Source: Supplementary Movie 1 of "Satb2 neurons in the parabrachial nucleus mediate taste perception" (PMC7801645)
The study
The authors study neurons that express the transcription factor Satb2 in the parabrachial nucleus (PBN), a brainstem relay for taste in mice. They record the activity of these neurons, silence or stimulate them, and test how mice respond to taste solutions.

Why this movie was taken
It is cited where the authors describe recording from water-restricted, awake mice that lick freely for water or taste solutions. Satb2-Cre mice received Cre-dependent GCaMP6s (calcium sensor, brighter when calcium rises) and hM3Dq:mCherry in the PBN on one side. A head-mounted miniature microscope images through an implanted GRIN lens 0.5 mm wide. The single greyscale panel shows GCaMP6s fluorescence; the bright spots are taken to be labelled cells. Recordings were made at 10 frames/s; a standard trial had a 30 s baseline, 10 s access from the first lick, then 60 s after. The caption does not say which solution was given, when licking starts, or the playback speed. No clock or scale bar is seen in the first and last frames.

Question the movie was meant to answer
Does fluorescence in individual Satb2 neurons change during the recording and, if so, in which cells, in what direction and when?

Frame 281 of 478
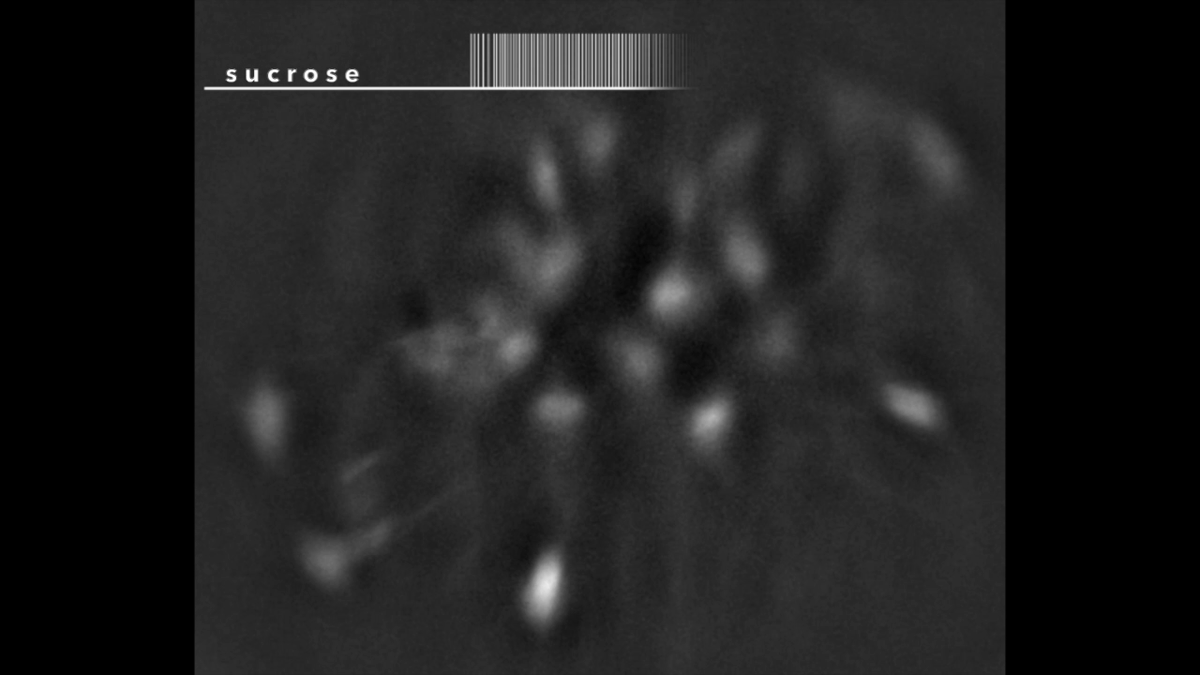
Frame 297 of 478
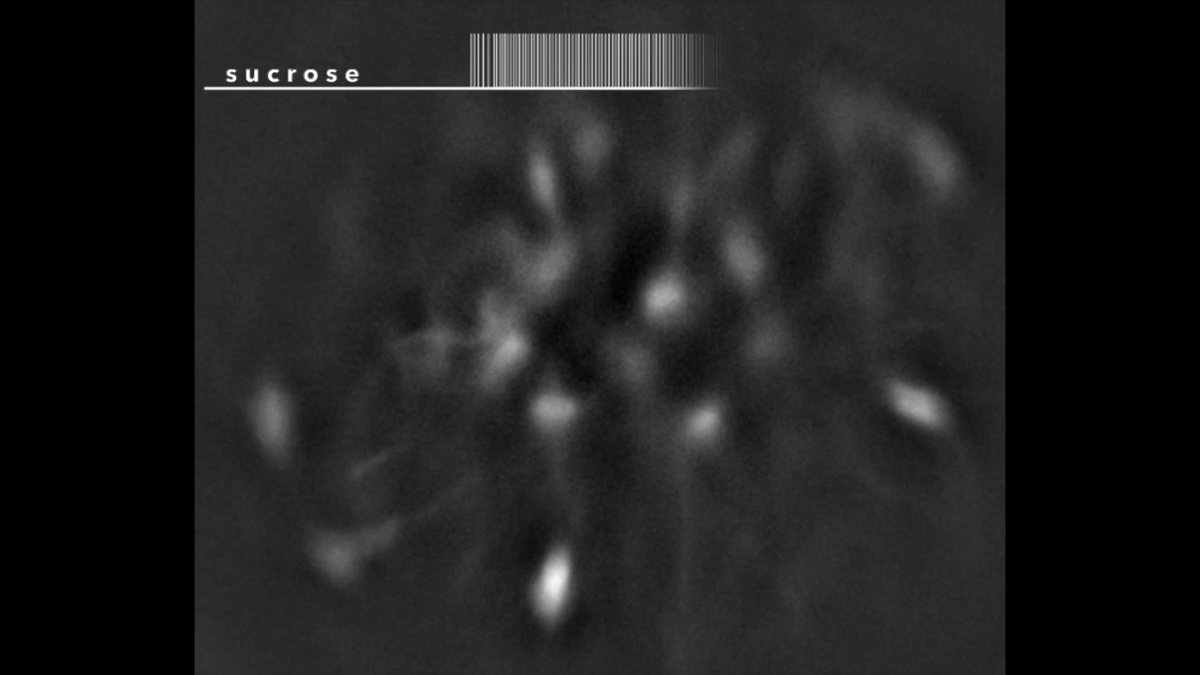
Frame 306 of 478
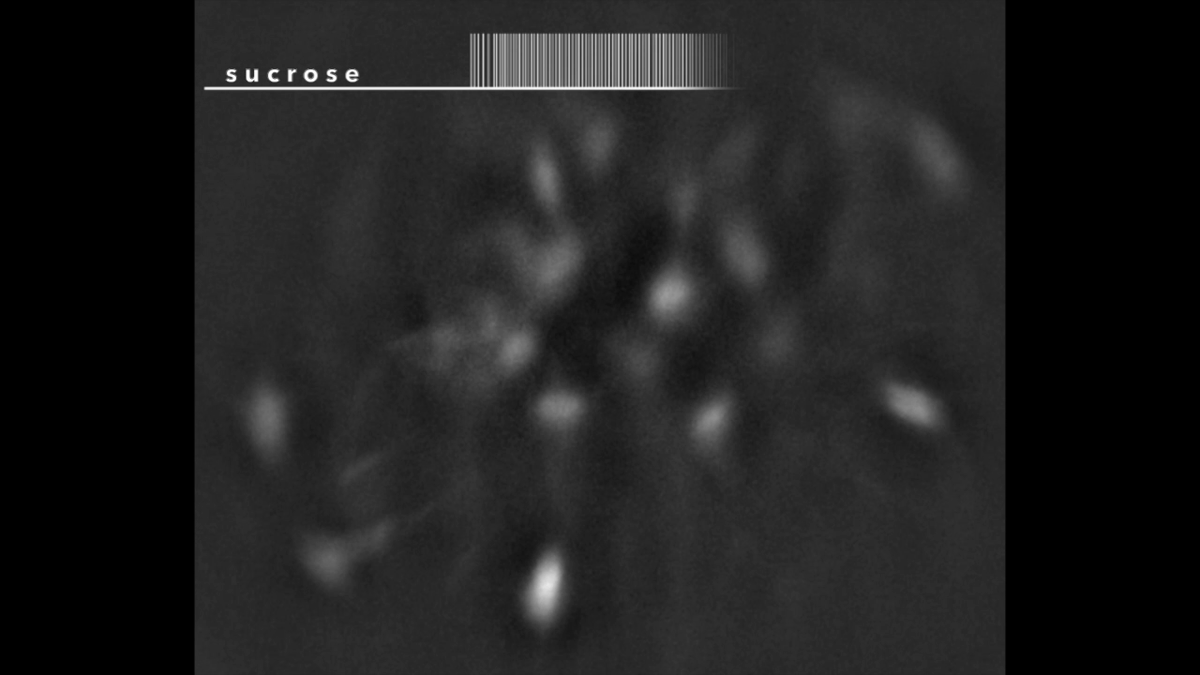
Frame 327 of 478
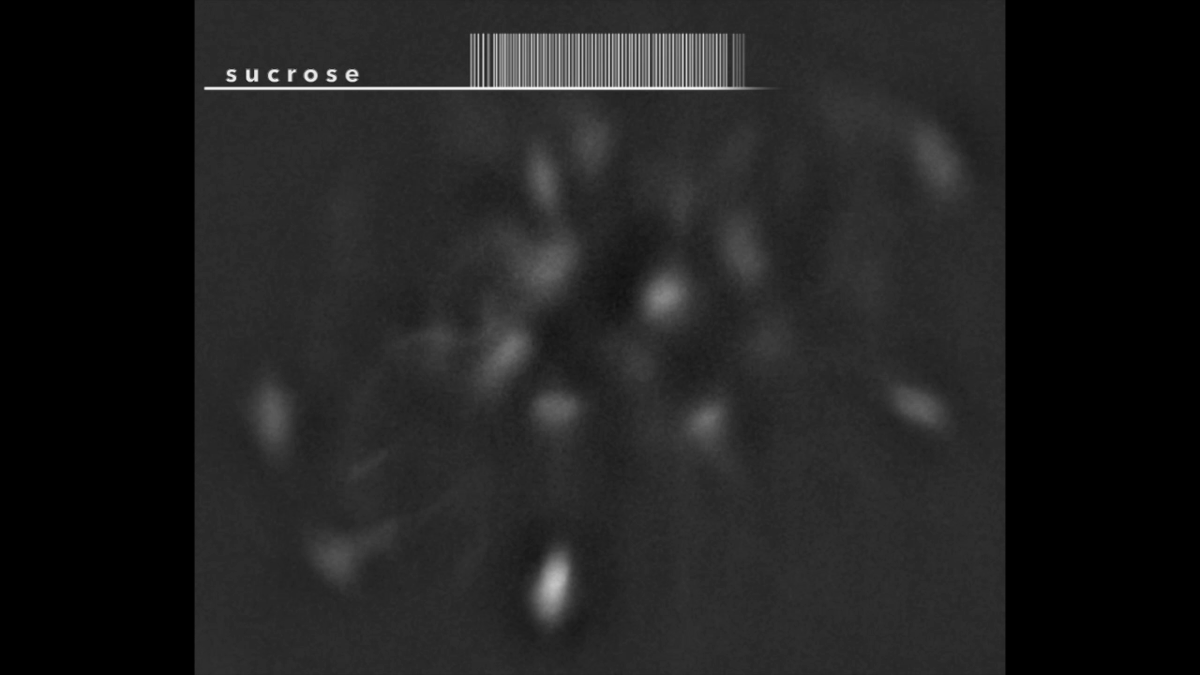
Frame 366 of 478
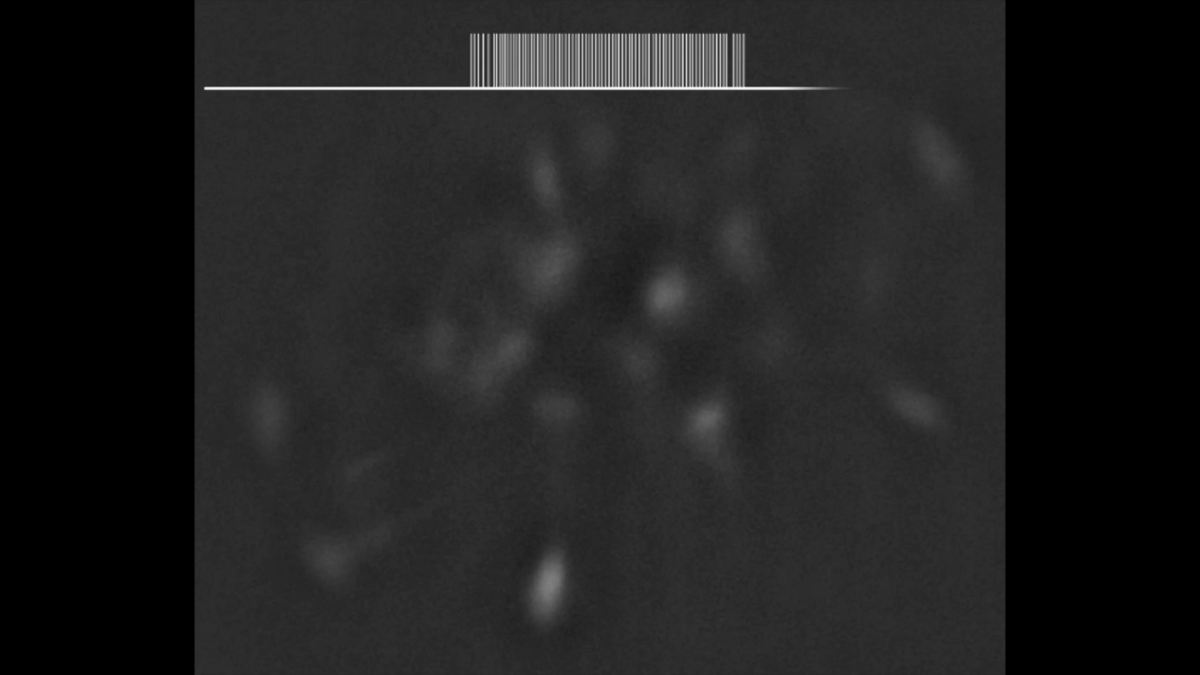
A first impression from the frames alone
Early responders rebound just after the last licks while the rest decay. Seen: around the last ticks the first leader brightens for about ten frames and then falls. The elongated upper soma rises with it, while bottom, central and lateral somata fade steadily. Earlier comparison at matching tissue positions argues against tilt. Inference: this may be an offset response, release from inhibition, or an unrecorded mouth event such as swallowing or spout withdrawal. An offset signal in taste relay neurons could mark the end of ingestion.

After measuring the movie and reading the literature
Some taste neurons briefly re-brighten after licking stops
In one trial from one mouse drinking sucrose, 4 of 33 measured spots brightened again for about a second just after the last lick while the rest faded, but only one did so more strongly than it had during licking, and the paper's own Figure 2 already plots such second peaks without discussing them.

The parabrachial nucleus relays taste from the brainstem. In this movie a mouse drinks sucrose for about ten seconds while calcium in Satb2 neurons is imaged. The first reader saw a few cells brighten again as licking ended. What drives this cannot be tested here: there is one trial and no jaw, swallowing or spout record.

The rise is there. The cell that responded first falls from about 184 to 86 grey levels, climbs to 103 at frame 336 and falls again. An upper soma rises weakly with it, and an outer clustered cell and a faint soma near the centre follow from about frame 335. Blind detection gives 4 of 33 spots rising, unchanged by motion regression. The rises are soma-shaped, surrounds are nearly flat and shifts are under one pixel. Axial movement is not fully excluded.

One result limits the claim. Three of the four spots rise no more than they did during licking, when up to eight, or thirteen in moving tissue, rise together. Only the first leader exceeds its own in-lick maximum. The late rises in the others may be ordinary bursts of a sucrose response.

The timing needs correction. Lick ticks fade in over thirty frames and the leader responds at frame 167, before the first tick is half bright. The faint tip of the bar must be the present, placing the last lick near frames 312-316. The rebounds follow by about 1 to 1.5 seconds, if licking took ten seconds.

The paper already plots the phenomenon. In Fig. 2a-b the cell at the leader's position has a second peak in its sweet trace about ten seconds after first lick. In Fig. 2c one cell rises again around lick end in three of three saccharin and three of three MSG trials, and after it in two of three citric acid trials, with little for water or salt. The heat map covers licking only, and Supplementary Fig. 3 gives averages. My text searches found no discussion.

Solution dependence in that published cell favours swallowing or leftover tastant, but several upturns begin before the last licks. Release from inhibition is weaker, since the rebounding cells were excited during drinking. The nearest separate report, in locus coeruleus, follows suppression and occurs whatever the solution.

An 'end of ingestion' signal is not supported. What is left as new is a count and a two-step order in one sucrose trial. Aligning all 54 cells to the last lick, with jaw video, would decide it.

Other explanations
1. Ordinary late bursts of a sucrose response, not tied to lick end (35%). For: 3 of 4 spots burst as strongly or more during licking. Against: leader exceeds its in-lick maximum; rises recur near lick end in Fig. 2c.
2. Offset or release from inhibition (10%). For: one cell in Fig. 2b is suppressed during licking and recovers. Against: all four rebounding spots were excited during licking.
3. Spout withdrawal or arousal alone (about 5%). For: access ended at about 10 s; locus coeruleus rises after licking whatever the solution (PMC11036117). Against: Fig. 2c rebound is small with water and salt in that cell.
4. Tilt, focus, registration (about 4%). Against: sub-pixel shift, motion regression leaves 4 of 4, soma-limited rises, two waves. Axial movement is not excluded.
5. Surround subtraction as neighbours dim (about 1-3%). Against: abrupt rises, smooth neighbour decay, surrounds nearly flat.

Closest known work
Nearest: PMC7801645 (source, opened): same neurons, second peaks at or after lick end plotted in Fig. 2b-c for saccharin, MSG, citric acid; not discussed. Left as new: only the count (4 of 33 spots, one sucrose trial) and the two-wave order.
PMC11036117 (opened, passages): locus coeruleus activated briefly after lick bursts in mice. Same: post-lick rise. Differs: suppressed during licking, rise for any solution tested, bulk photometry.
PMC3790754 (opened, passages): time course of rat PBN taste responses with water rinse in an acute preparation; passages read describe onset phases, not a rebound.
PMC11286463 (opened, passages): rostral NTS in eating rats; passages read report no post-lick rebound.
PMC10700140 (not opened, search listing only): caudal NTS feedback in meal termination; different cells.

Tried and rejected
First ROI for the upper soma (745,250) did not rise; the difference map located the rising one at (741,146). Half-bright tick timing was rejected because it puts the response before the first lick. Motion regression, surround annuli, matched-lag nulls and control maps did not remove the rises. Blind segmentation recovered the same count of 4 but withdrew my earlier suggestion that all four stand out from in-lick fluctuation: only the leader does. Frame interpolation was not detected in a corner patch; playback rate is inferred from 10 s access.

